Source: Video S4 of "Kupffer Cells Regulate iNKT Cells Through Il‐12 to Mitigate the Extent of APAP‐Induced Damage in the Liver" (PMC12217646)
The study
The authors give mice an overdose of APAP (200 mg/kg, intraperitoneal, after an overnight fast) and use intravital microscopy of the liver in anaesthetised mice, with molecular assays, to study what immune cells do during the injury.

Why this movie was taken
It films two immune cell types together in the liver of a living APAP-treated Cxcr6 Gfp/+ mouse. Green is GFP, used here to mark iNKT cells (the methods describe removing NK cells with anti-asialo GM1 antibody). Red is Alexa Fluor 647 anti-F4/80 antibody, injected intravenously to label Kupffer cells, the resident liver macrophages. Single panel, 20× objective. The caption gives 20 min of recording; the general methods give 30 s between frames. The hours since APAP are not stated for this movie, and the frames shown have no clock or scale bar.

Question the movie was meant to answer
How do iNKT cells and Kupffer cells move and sit relative to each other in the liver after APAP?

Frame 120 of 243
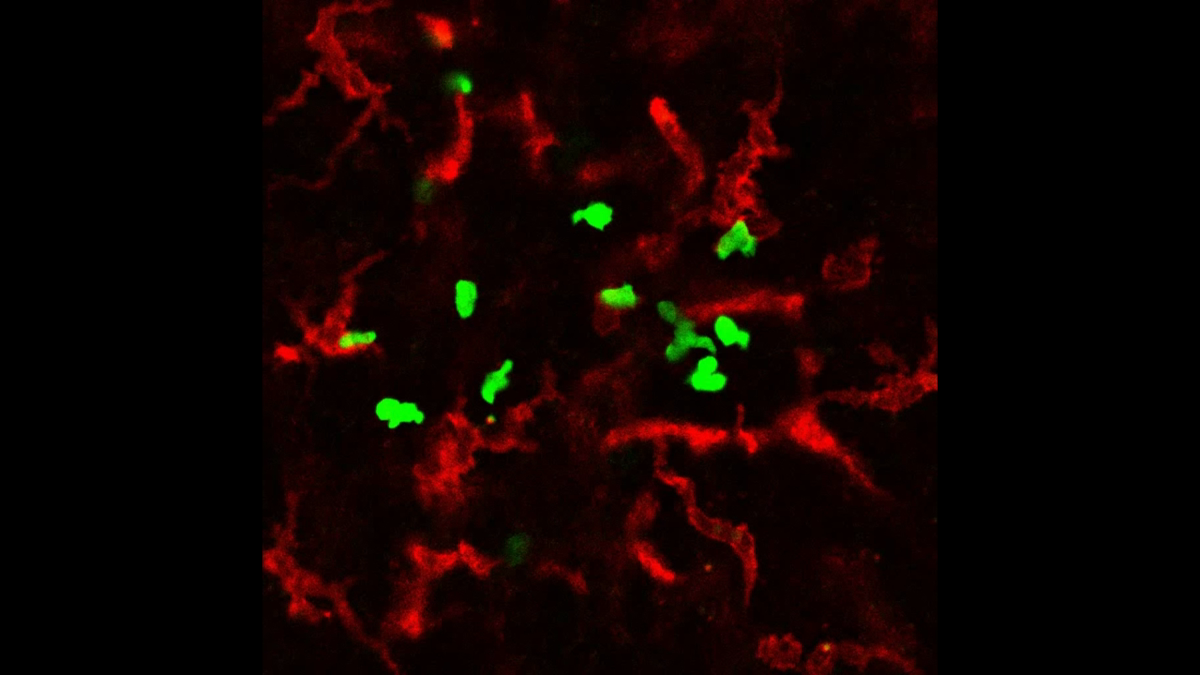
The liver's sinusoids, narrow blood channels between plates of hepatocytes (both unlabelled and dark here), are the usual home of both immune cells being filmed. Kupffer cells are resident macrophages that sit in the sinusoids and filter blood, so intravenous anti-F4/80 reaches them readily. In other studies, iNKT cells patrol sinusoids by slow crawling; the adhesion pair LFA-1 and ICAM-1 helps hold them there, while CXCR6 and its ligand CXCL16 support their survival and draw more in during injury rather than drive the crawling [PMC7527534]. They recognise lipids on CD1d, which Kupffer cells can present. APAP overdose produces a reactive metabolite that kills hepatocytes, whose debris can activate Kupffer cells. The experiment asks whether iNKT cells keep patrolling or linger beside these macrophages.

As the recording opens, the Kupffer cells are mostly stretched and branched, as expected for cells moulded to sinusoids, though a few look rounded. About a dozen GFP-bright cells, presumably mostly iNKT cells, lie among them; several have lobes or a narrow extension, suggesting active crawling. Some abut or overlap Kupffer cells, including one at the base of a broad, ragged macrophage, while others have no labelled macrophage beside them. A loose group gathers near one elongated Kupffer cell, possibly by recruitment or by chance. Overlap alone cannot prove contact, and this first image cannot show motility, whether a cell is inside a vessel, or whether APAP caused this arrangement.

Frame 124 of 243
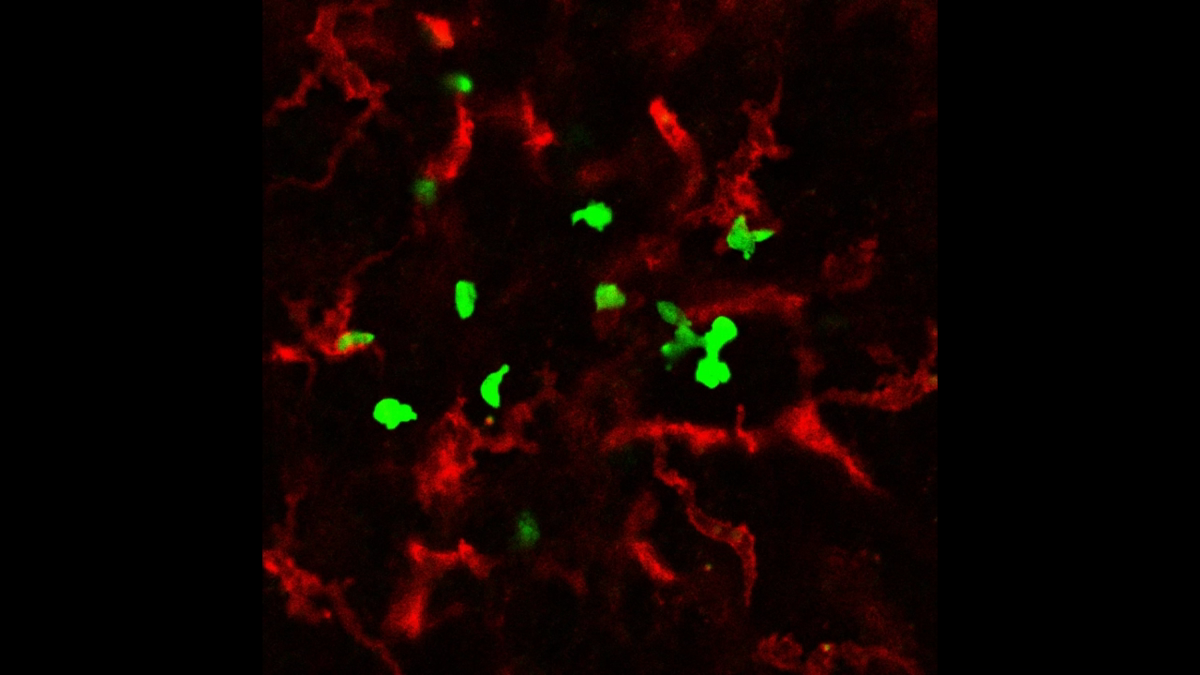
The iNKT cells are probing and changing shape far more than they are travelling, while the Kupffer cells hold their positions, as expected of resident macrophages anchored in the sinusoids. At the base of the ragged macrophage, one iNKT cell pushes out a pointed protrusion yet keeps its body there, which fits continued adhesion better than a passing crossing. The cell over a small, faint Kupffer cell draws in and shifts slightly, still overlapping it.

In the loose group, two bright cells that were separate become linked by a narrow bridge after the lower one extends upward. This is probably contact or overlap at this resolution, not fusion. A dim cell near the lower macrophage moves a fraction of its length away from it and brightens, probably by rising toward focus.

Such remodelling probably reflects actin-driven protrusion and retraction. Cells without a labelled macrophage beside them also barely move, so Kupffer contact alone does not explain the slow displacement over this short interval.

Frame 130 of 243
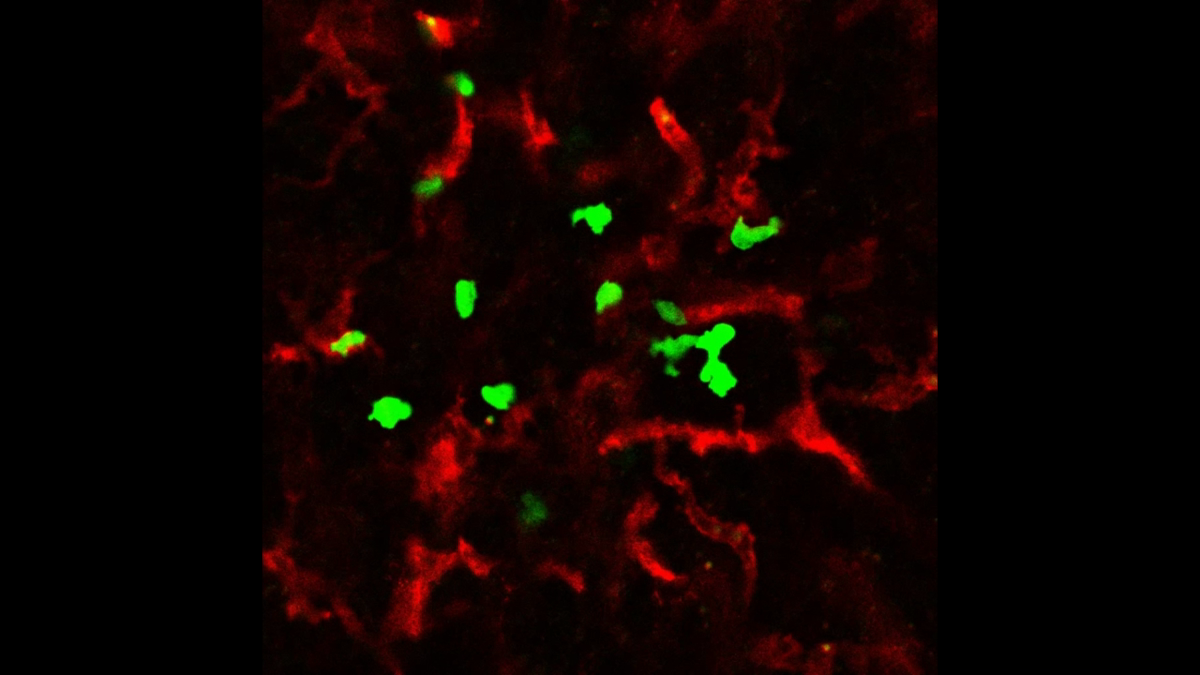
One iNKT cell is travelling while most others remodel where they sit. The dim cell keeps its heading away from the lower macrophage and covers a bit more than half its length, moving toward the ragged central Kupffer cell. Nearer that macrophage, a crescent-shaped iNKT cell makes a shorter crawl: it draws in its thin upper extension, then rounds up with its body closer to the macrophage's side branch. This order fits tail retraction by actomyosin contraction, though whether the macrophage attracts either cell remains unknown.

The iNKT cell at the base of the broad macrophage trades its points for a smoother, curved body, yet stays beside it. That strengthens the case for sustained association, without proving signalling.

In the loose group, the bright cells stay bridged as the lower one splits into lobes. The upper dim cell separates from its neighbour, so these associations are not all fixed.

Another iNKT cell brightens and flattens at the lower tip of an upper Kupffer cell. Kupffer bodies stay put; their fading or sharpening branches probably reflect a slight focal shift rather than process growth or loss.

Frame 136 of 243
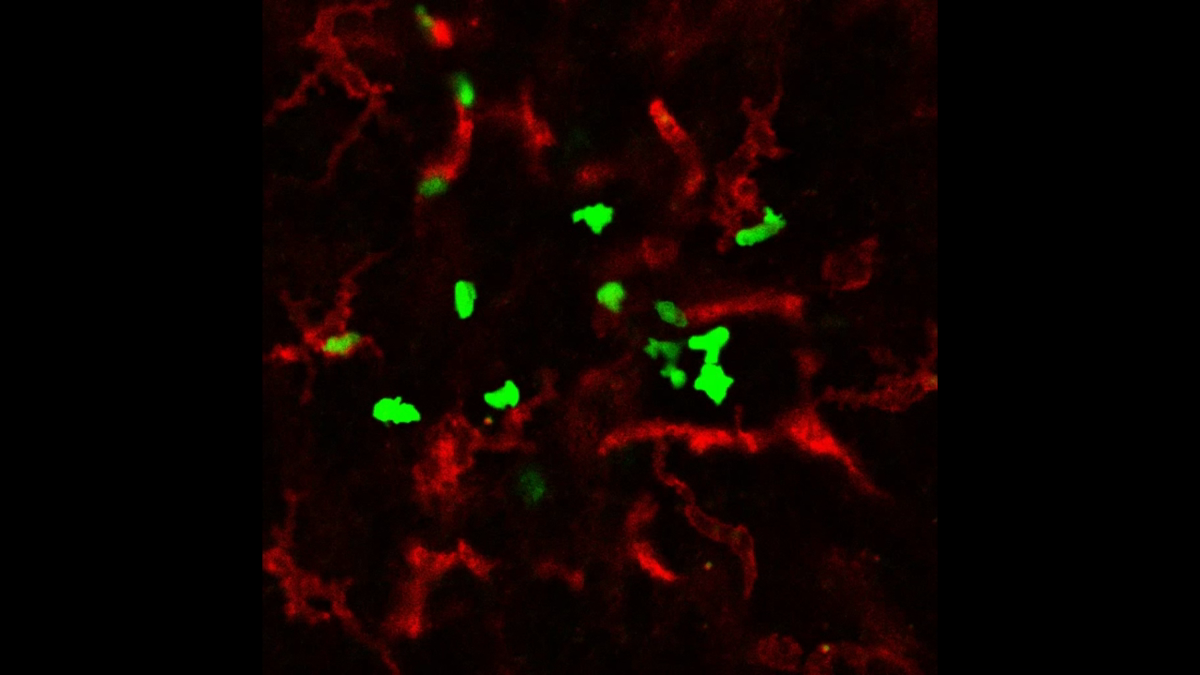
The iNKT cells are still mostly reshaping near where they sit, but the dim cell below the ragged central Kupffer cell keeps crawling: it advances by about three-quarters of its own length toward that macrophage's side branch. It stays dim, so it probably lies at the edge of the focal plane, and its target is unknown.

In the loose group, the upper bright cell loses its link to the dim neighbour and keeps a stalk toward the lower cell, which compacts. A thin dark gap now marks the boundary there, supporting two separate cells. The bridge therefore now looks like the upper cell's stalk, rather than only an extension of the lower cell.

The iNKT cell beside the broad, ragged macrophage straightens into a rod yet stays alongside. By contrast, the uppermost iNKT cell draws away from its Kupffer partner and loses much of its overlap. Lingering and parting thus coexist, while Kupffer bodies hold their places.

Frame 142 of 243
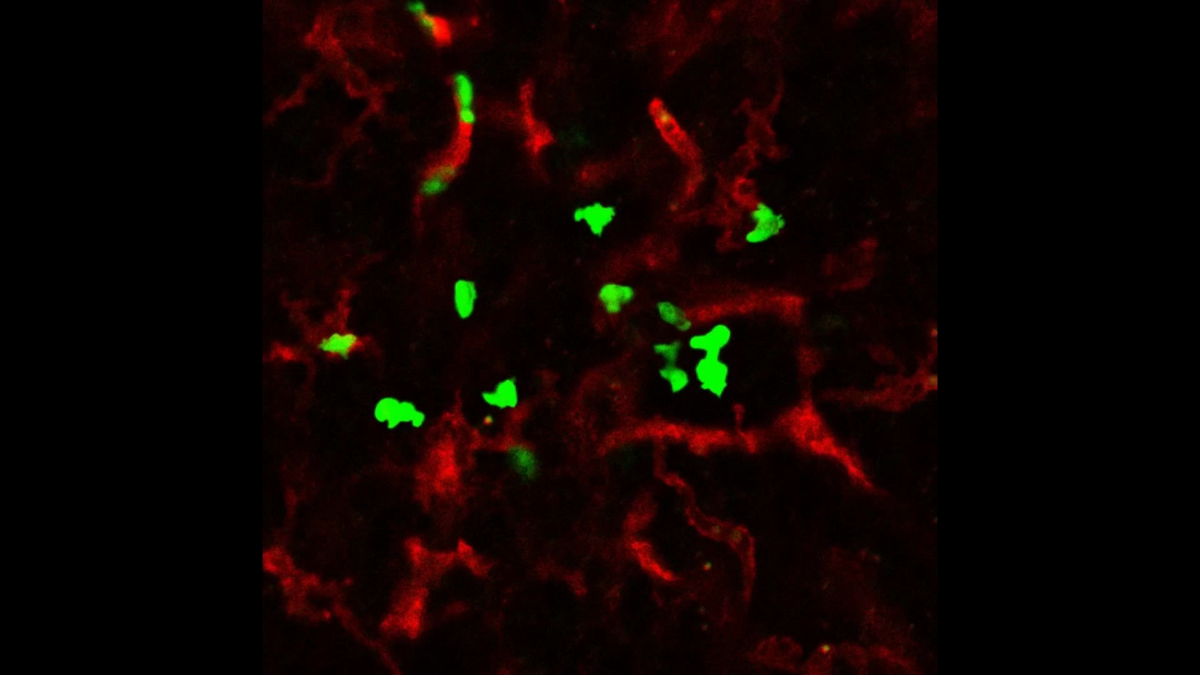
An iNKT cell is now extending along a Kupffer cell. At the upper end of the curved macrophage, it stretches from a compact body into a strip and pushes a small bulb down the macrophage's length. This is probably actin-driven crawling along the sinusoid they share, using its wall or the macrophage as a surface.

The dim iNKT cell keeps its heading and reaches the side branch of the ragged central Kupffer cell. It moves most of a body length, in about one minute if the images evenly span 20 minutes, a pace plausible for patrolling. Whether it will stop there is unknown.

The iNKT cell beside the broad macrophage folds from a rod into a crescent without leaving, so adhesion still fits. In the loose group, the dark gap between the bright cells closes, probably through renewed overlap, so their boundary is visible only intermittently. Kupffer bodies remain in place.

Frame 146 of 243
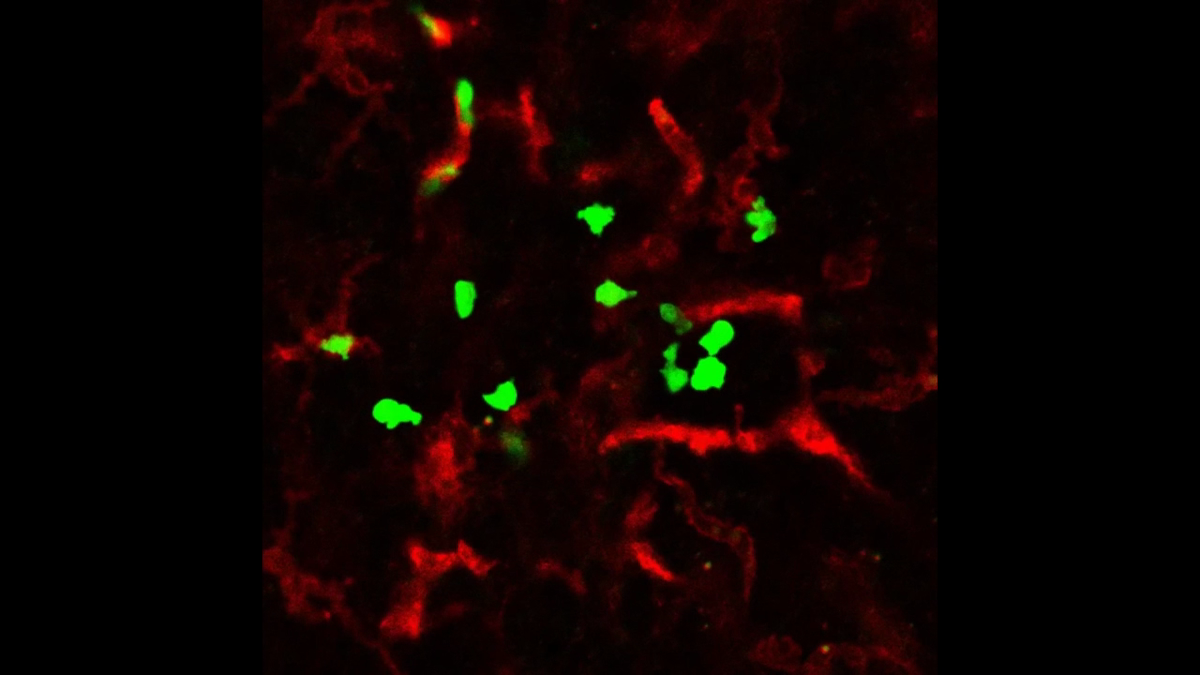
The iNKT cells keep reshaping where they sit, and the bright pair in the loose group now reads more clearly as two cells. The upper cell pulls its stalk in and becomes oval, the lower one compacts, and only a pinched point joins them. This probably reflects actomyosin retraction, and it weakens any idea of fusion.

The lobed iNKT cell to the left of that group smooths its body and sends a thin spike toward its dim neighbour without reaching it. This could be a probing protrusion or a trailing tail; the body's next move would tell.

The strip along the curved macrophage barely lengthens further. Its leading bulb dims and blurs, so the cell has paused, partly retracted or tilted out of focus. The iNKT cell at the lower tip stretches up the same macrophage toward it.

The dim crawler still advances at the ragged macrophage's side branch, by about half a body length, so arrival has not slowed it. The cell beside the broad macrophage becomes lobed yet stays, extending that association. Kupffer bodies remain in place.

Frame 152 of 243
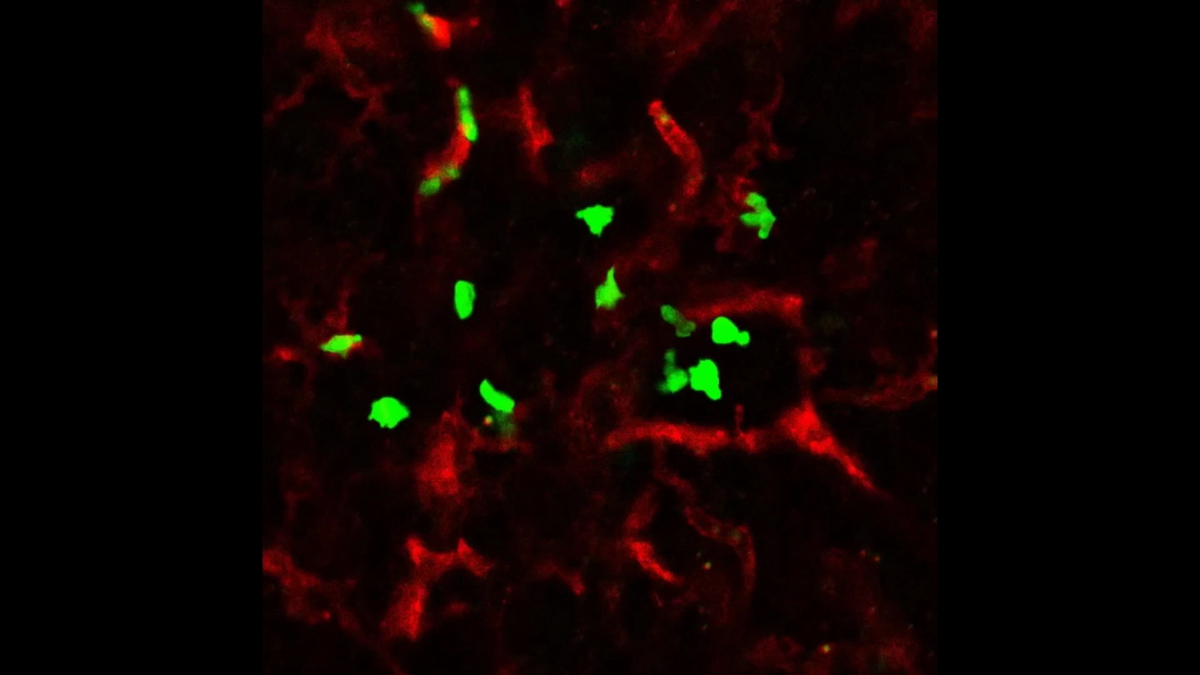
The iNKT cells are changing partners as they probe, so several of these contacts look brief. The bright pair in the loose group comes fully apart: the pinched link goes first, then the upper cell rounds up and pushes a bulb away from its former partner. This confirms two cells. The lower cell extends a lobe the other way and now abuts its dim neighbour.

The iNKT cell left of the group withdraws its spike and raises a new one roughly at right angles while its body stays put. That favours the spike as a probing protrusion over a trailing tail, probably a switch in where actin pushes the membrane.

Along the curved macrophage, the paused iNKT cell resumes, its bright bulk shifting into the leading end. The dim crawler moves on past the Kupffer side branch to meet the iNKT cell above, which thins into a rod; they touch or overlap. The iNKT cell beside the broad macrophage stays, lobes still shifting, and Kupffer bodies hold their places.

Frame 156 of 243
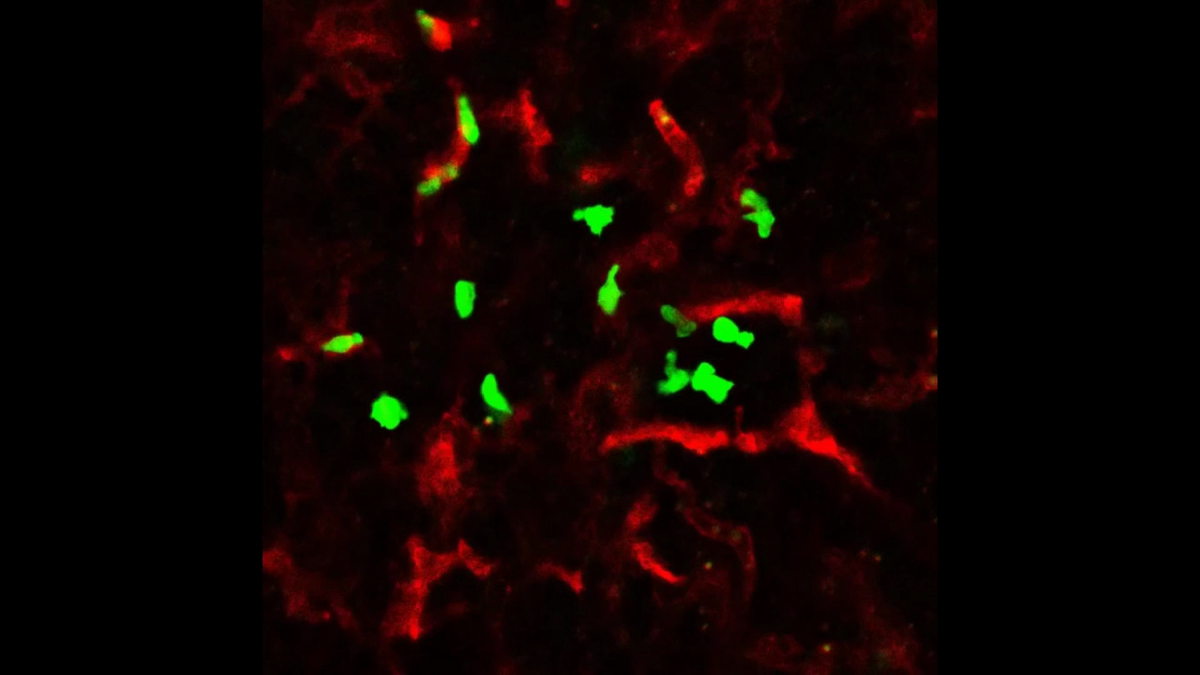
The iNKT cells now show protrusion and rear retraction more clearly than travel. Left of the loose group, the spike raised earlier lengthens into a stalk as the body narrows behind it. The body has not followed, so this still looks like a probe, though one that is persisting.

Along the curved macrophage, the trailing end of the iNKT strip draws in while its leading end advances only slightly. That is the rear-retraction half of a crawling step, probably driven by myosin contraction.

In the loose group, the upper bright cell's bulb stands out on a narrow neck. The lower one spreads a broad lobe away from its dim neighbour yet stays joined at a thin point, so that contact is loosening.

The dim crawler fades almost completely beneath the iNKT cell it met, which broadens above and tapers below. It probably slipped out of focus or under its partner; merging cannot be inferred. The iNKT cell beside the broad macrophage remains, and Kupffer bodies hold their places.

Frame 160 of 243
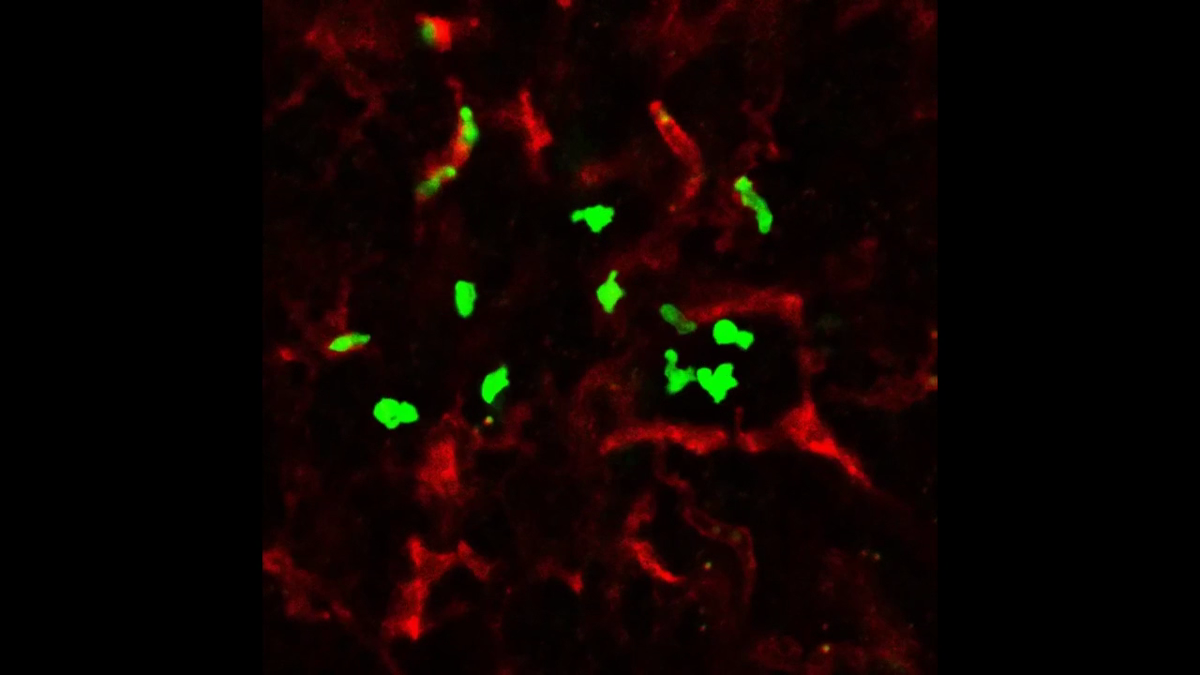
The iNKT cells are redirecting their protrusions without committing to travel. Left of the loose group, the stalk shortens and the body rounds into a diamond instead of following. This strengthens the reading of a probe, persistent but now being withdrawn.

The iNKT cell that met the dim crawler draws in its lower taper and then points its upper end the opposite way, a likely switch in polarity. The crawler's faint trace below it is almost gone, so its fate stays unresolved. Nearby, a rounded iNKT cell first holds its shape, then pushes a broad lobe toward these cells and the ragged central Kupffer cell; direction alone does not show attraction.

Beside the broad macrophage, the forked iNKT cell straightens back into a rod but stays, so shape change and retention continue together. The loose group's lower cell grows new lobes while keeping its thin link. Kupffer bodies hold position; dimming of several suggests a focal shift.

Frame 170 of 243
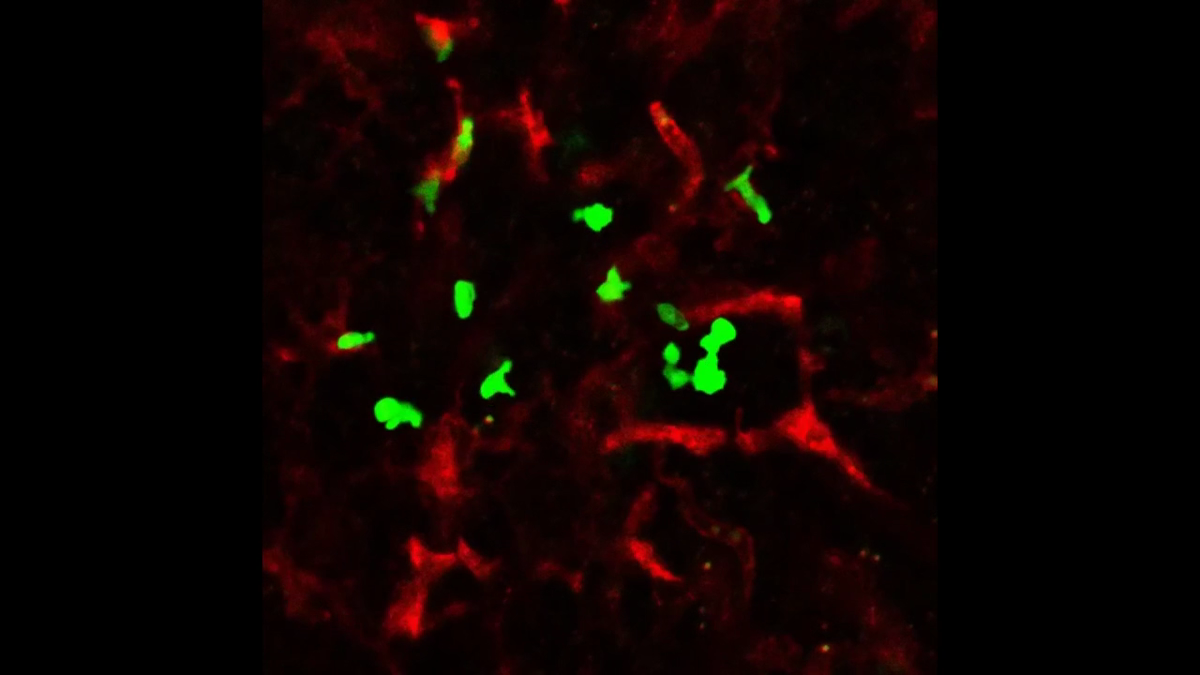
The iNKT cells are remaking contacts they had broken. In the loose group, the upper bright cell draws in its outward bulb and rounds up, then reaches back toward its former partner, whose own lobes compact. A bridge joins them again, fairly quickly and only at the end of the interval. Their separation was therefore not a lasting departure; actin-driven probing between close neighbours probably explains repeated touching, without showing that they signal. Their dim neighbour meanwhile pinches into a bulb and a body.

Several iNKT cells also travel along Kupffer cells. The uppermost shifts from its macrophage's side to its lower edge, while the one at the curved macrophage's lower tip slides outward, spreading and dimming; whether it is leaving is not yet clear. The upper cell there inches downward as its rear shortens.

Beside the broad macrophage, the iNKT rod forks again at one end yet stays. Small steps have added up there: since the recording began it has edged about a body length from the macrophage's base up along its flank, so this association is a slow slide, not a fixed anchor. Kupffer bodies hold their places, so it is the iNKT cells that change these pairings.

